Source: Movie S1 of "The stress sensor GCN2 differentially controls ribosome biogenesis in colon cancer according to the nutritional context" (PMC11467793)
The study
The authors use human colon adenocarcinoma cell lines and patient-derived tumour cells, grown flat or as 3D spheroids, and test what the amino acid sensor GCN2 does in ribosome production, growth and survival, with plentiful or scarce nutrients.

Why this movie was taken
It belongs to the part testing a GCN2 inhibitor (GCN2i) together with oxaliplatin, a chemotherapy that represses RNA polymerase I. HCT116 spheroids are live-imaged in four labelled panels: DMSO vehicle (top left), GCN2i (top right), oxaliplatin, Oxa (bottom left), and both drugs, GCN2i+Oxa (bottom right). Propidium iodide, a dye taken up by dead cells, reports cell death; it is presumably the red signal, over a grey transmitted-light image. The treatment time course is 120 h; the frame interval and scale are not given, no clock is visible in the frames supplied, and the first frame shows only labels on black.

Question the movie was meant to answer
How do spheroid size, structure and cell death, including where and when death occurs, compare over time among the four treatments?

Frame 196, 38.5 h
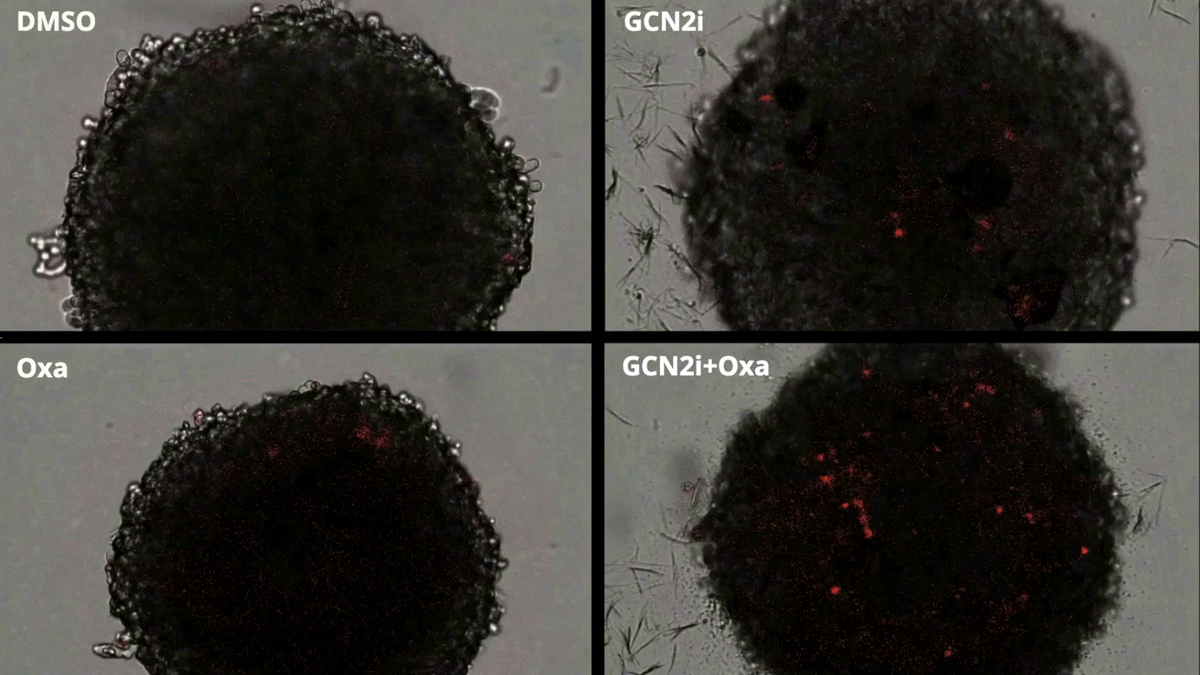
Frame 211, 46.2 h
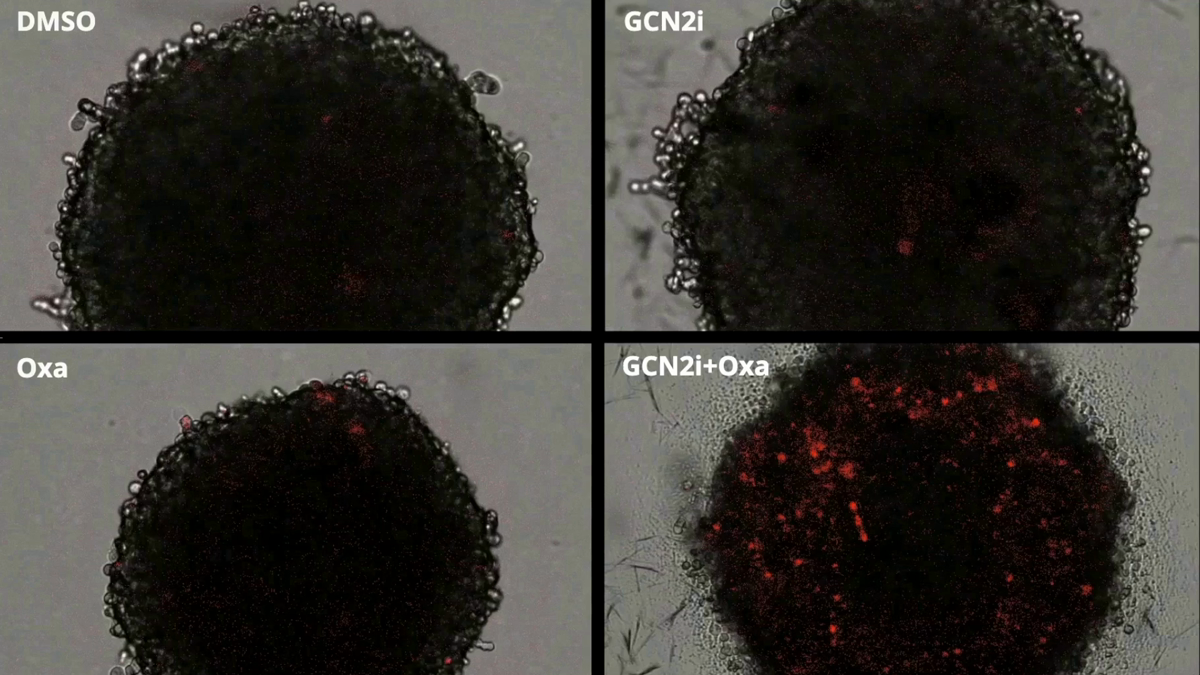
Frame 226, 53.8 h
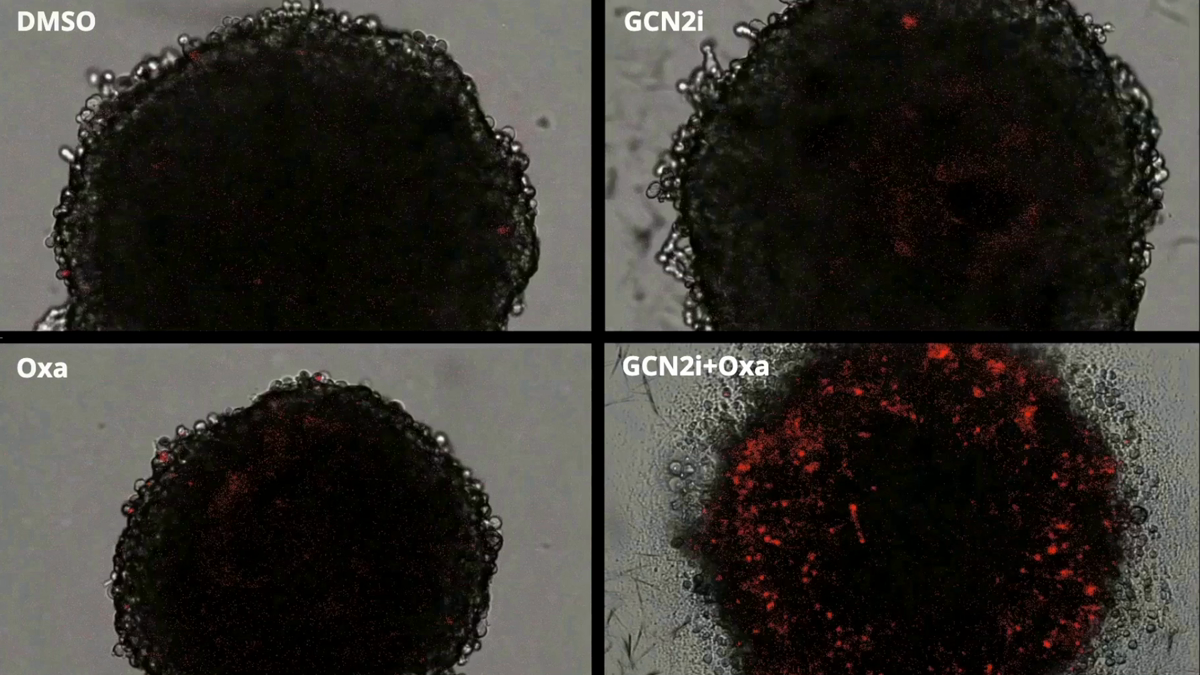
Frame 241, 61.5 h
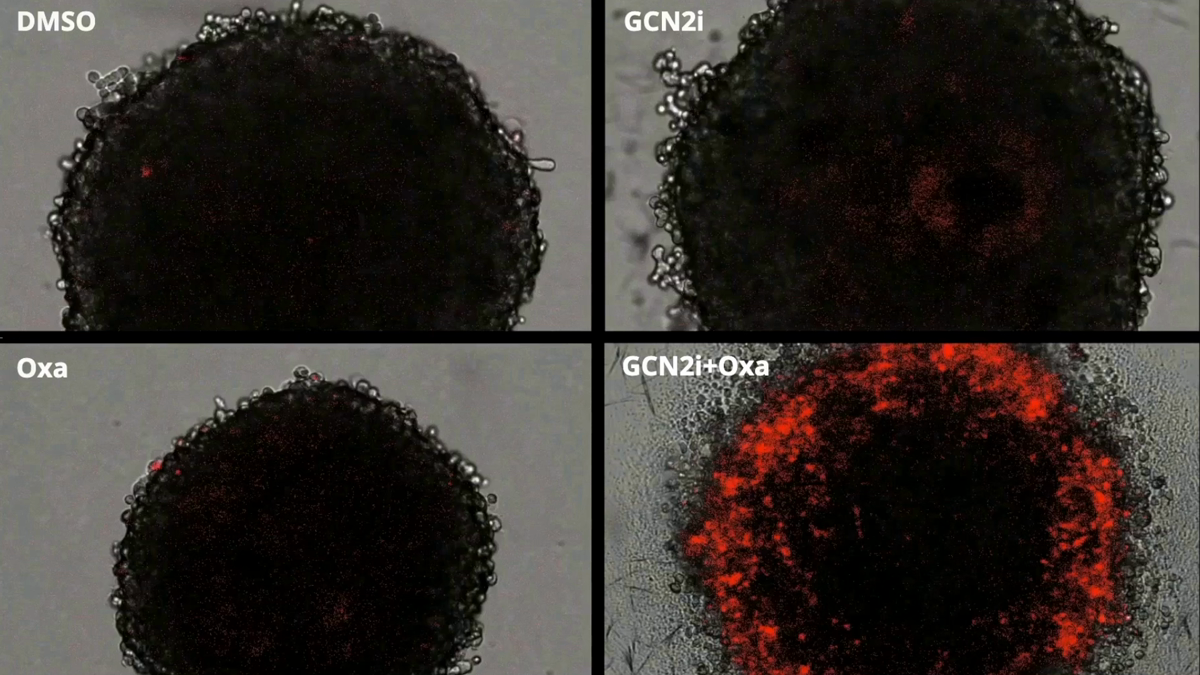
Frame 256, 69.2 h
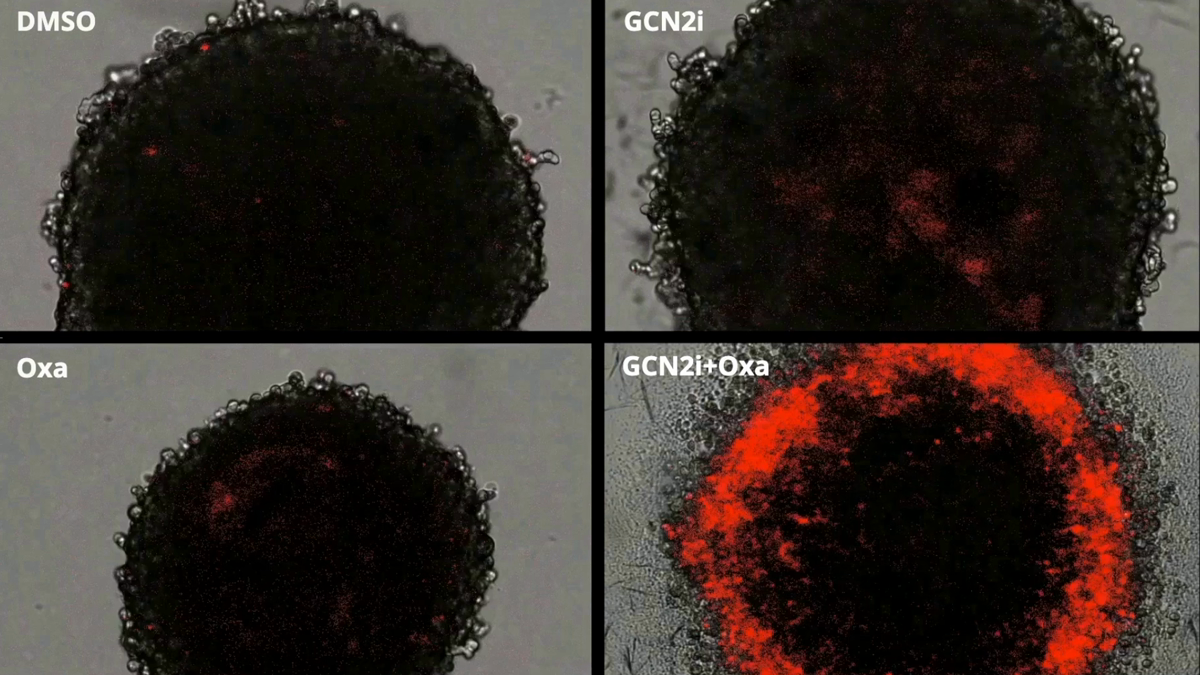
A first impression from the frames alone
Visible death starts beneath the rim and its stained band shifts outward to the surface. Frames: at 38.5-53.8 h many propidium iodide spots lie inside the outline, some at middle radius, with a dye-poor fringe of dark tissue outside them. Only at 61.5-69.2 h does dense stain reach the outer margin, while inner spots fade. The final shell hides this history. Inference: if real, the first vulnerable cells are subsurface, where drug reaches but amino acids or oxygen are already limiting, and the surface layer fails or is shed later. This complicates the simple reading that drug access makes the surface die first. Alternatives: surface cells broke into membrane-sealed, dye-negative fragments first; the spots lie on the upper or lower face and only project inward; or focus changed.

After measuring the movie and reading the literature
Death dye spreads outward while the surface crumbles
In the one tumour ball given both drugs, dye marking dead cells first appears inside the outline and reaches the edge about a day later, but by the first such image the edge was already shedding undyed fragments and was out of focus, so the movie cannot show that buried cells die first.

The test that would settle this, the depth of the first dead cells, cannot be run: there is one spheroid and no z-stack.

When a spheroid dies under two drugs, the layer that goes first hints at whether drug access or starvation sets the pattern. The first reader saw dye-marked death begin inside the outline of the GCN2i+Oxa spheroid and reach the edge later. As a flat picture this is broadly right, in 1 of 1 spheroid. The file holds 16 distinct images, about 8 h apart. Median distance of dye from the outline falls from 89 to 68, 48 and 34 px at 40-64 h, and nine of nine threshold settings agree. But spot counts support a dye-poor rim in a single image: 1 of 12 spots in the outer 30 px at 40 h (p = 0.30), 6 of 64 at 48 h (p = 0.033), 24 of 111 at 56 h (no deficit). Refound spots barely move; new ones appear farther out.

The biological reading is not supported. First, the surface was already breaking up. Dark undyed particles just outside rise from 14 at 32 h to 71 at 40 h and 174 at 48 h, with no such rise in the other three panels (visible). Debris and the first extra spots appear in the same image, so neither can be called first. Second, the panel is focused near the well floor with a blurred rim, so dying cells on the underside would project inside the outline. Inner compact spots are as sharp as those near the outline (44 spots at 48 h), and in the GCN2i panel 8 of 8 spots dim when the focus is raised from floor to rim, though only 2 had been bright in both earlier images. Third, a red rod present since 8 h dims along with the inner spots, so fading may be optical.

Against my reading: rim and crystal sharpness shift somewhat between 40 and 48 h, sharp spots could lie a layer or two deep, and GCN2i alone does kill inner cells (Fig 2F,G). I put geometry plus undyed surface loss at about 60% and true subsurface-first death at about 20%. Any nutrient or oxygen cause is untested.

The paper reports peripheral death and lost structure, and shows the end point, not the order. The nearest work, PI time-lapse of HCT116 spheroids after heat or radiation, already describes coronas leaving the focal plane and PI areas that widen with time; oxaliplatin alone raises caspase-3 only in the outer rim. What remains is a caution: undyed debris should be read beside the dye.

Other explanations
A. True subsurface-first death (about 20%). For: 6 of 64 spots in the outer 30 px at 48 h; GCN2i alone hollows the core and raises cleaved caspase-3 and PARP in sections (Fig 2F,G). Against: surface debris already at 40 h; no deficit at 56 h (24 of 111); depth unknown; oxaliplatin alone raises caspase-3 only in the outer rim of HCT116 spheroids (PMC2768443). No oxygen or nutrient marker.
B. Change of focus alone (about 10%). For: rim and crystal sharpness change between 40 and 48 h; the GCN2i panel is plainly refocused at that time (rim gradient 11.2 to 25.4). Against: combination-panel crystals stay recognisable to 72 h; mean red rises from 4.6 to 34.9 between 40 and 72 h, including background.
C. Chance placement of few spots (about 10%). Fits 40 h (1 of 12, p = 0.30); less so 48 h (p = 0.033, uncorrected).
D. Optical loss in a darkening centre. Probable contributor to fading inner spots and to the final shell (rod fades; centre transmitted light 5.0 to 3.1 at 48-72 h). It does not explain the early dye-poor rim.
E. Threshold or frame-repeat artefact. Rejected for the profile (nine of nine settings agree); repeats do overstate the sampling.

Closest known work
PMC6997397 (opened in passages), nearest. HCT116 spheroids in U-shaped wells, PI time-lapse. Same: shed dead cells form a corona, whose outer parts are stated to leave the focal plane; after heat, centrally enhanced PI with the stained area widening over time; after radiation, loss from outside inwards. Differs: heat and radiation, not GCN2i plus oxaliplatin.
PMC2768443 (opened in passages): oxaliplatin on HCT116 spheroids, 24 h; caspase-3 restricted to the outer rim. Differs: no GCN2i, fixed sections.
PMC7796078 (opened in passages): uncleared spheroids show PI mainly in external layers because light penetration is limited. Differs: fixed spheroids.
PMC9146796 (opened in passages): oxaliplatin raises caspase-3 in HCT116 spheroids at 2 days; no layer order found.
PMC12056507 (opened in passages): debris from treated spheroids obscures the outline.
Left as new: only a description, in one spheroid, that dye starts inside the outline at 40-48 h under this drug pair while undyed fragments surround it.

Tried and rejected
Measured: radial and outline-distance profiles, spot counts against area, spot refinding, spot sharpness by position, crystal and rim focus, a fixed red rod, debris texture and particle counts in four panels, and the GCN2i refocus as a positive control for focus. Rejected: threshold choice (nine settings agree); movement of stained cells (1-3 px); the 40 h rim deficit (1 of 12). Corrected from my first draft: dye at 100-120 px radius falls rather than staying level; all inner fading is now stated by radius. Limits: left-half debris is confounded by crystals, so the right half was used; texture saturates from 48 h; matching is weak because chance refinding is 24-41%; the refocus control has only 2 spots seen in both earlier images. Unresolved: true depth, a small focal shift at 48 h, and order within 32-40 h.

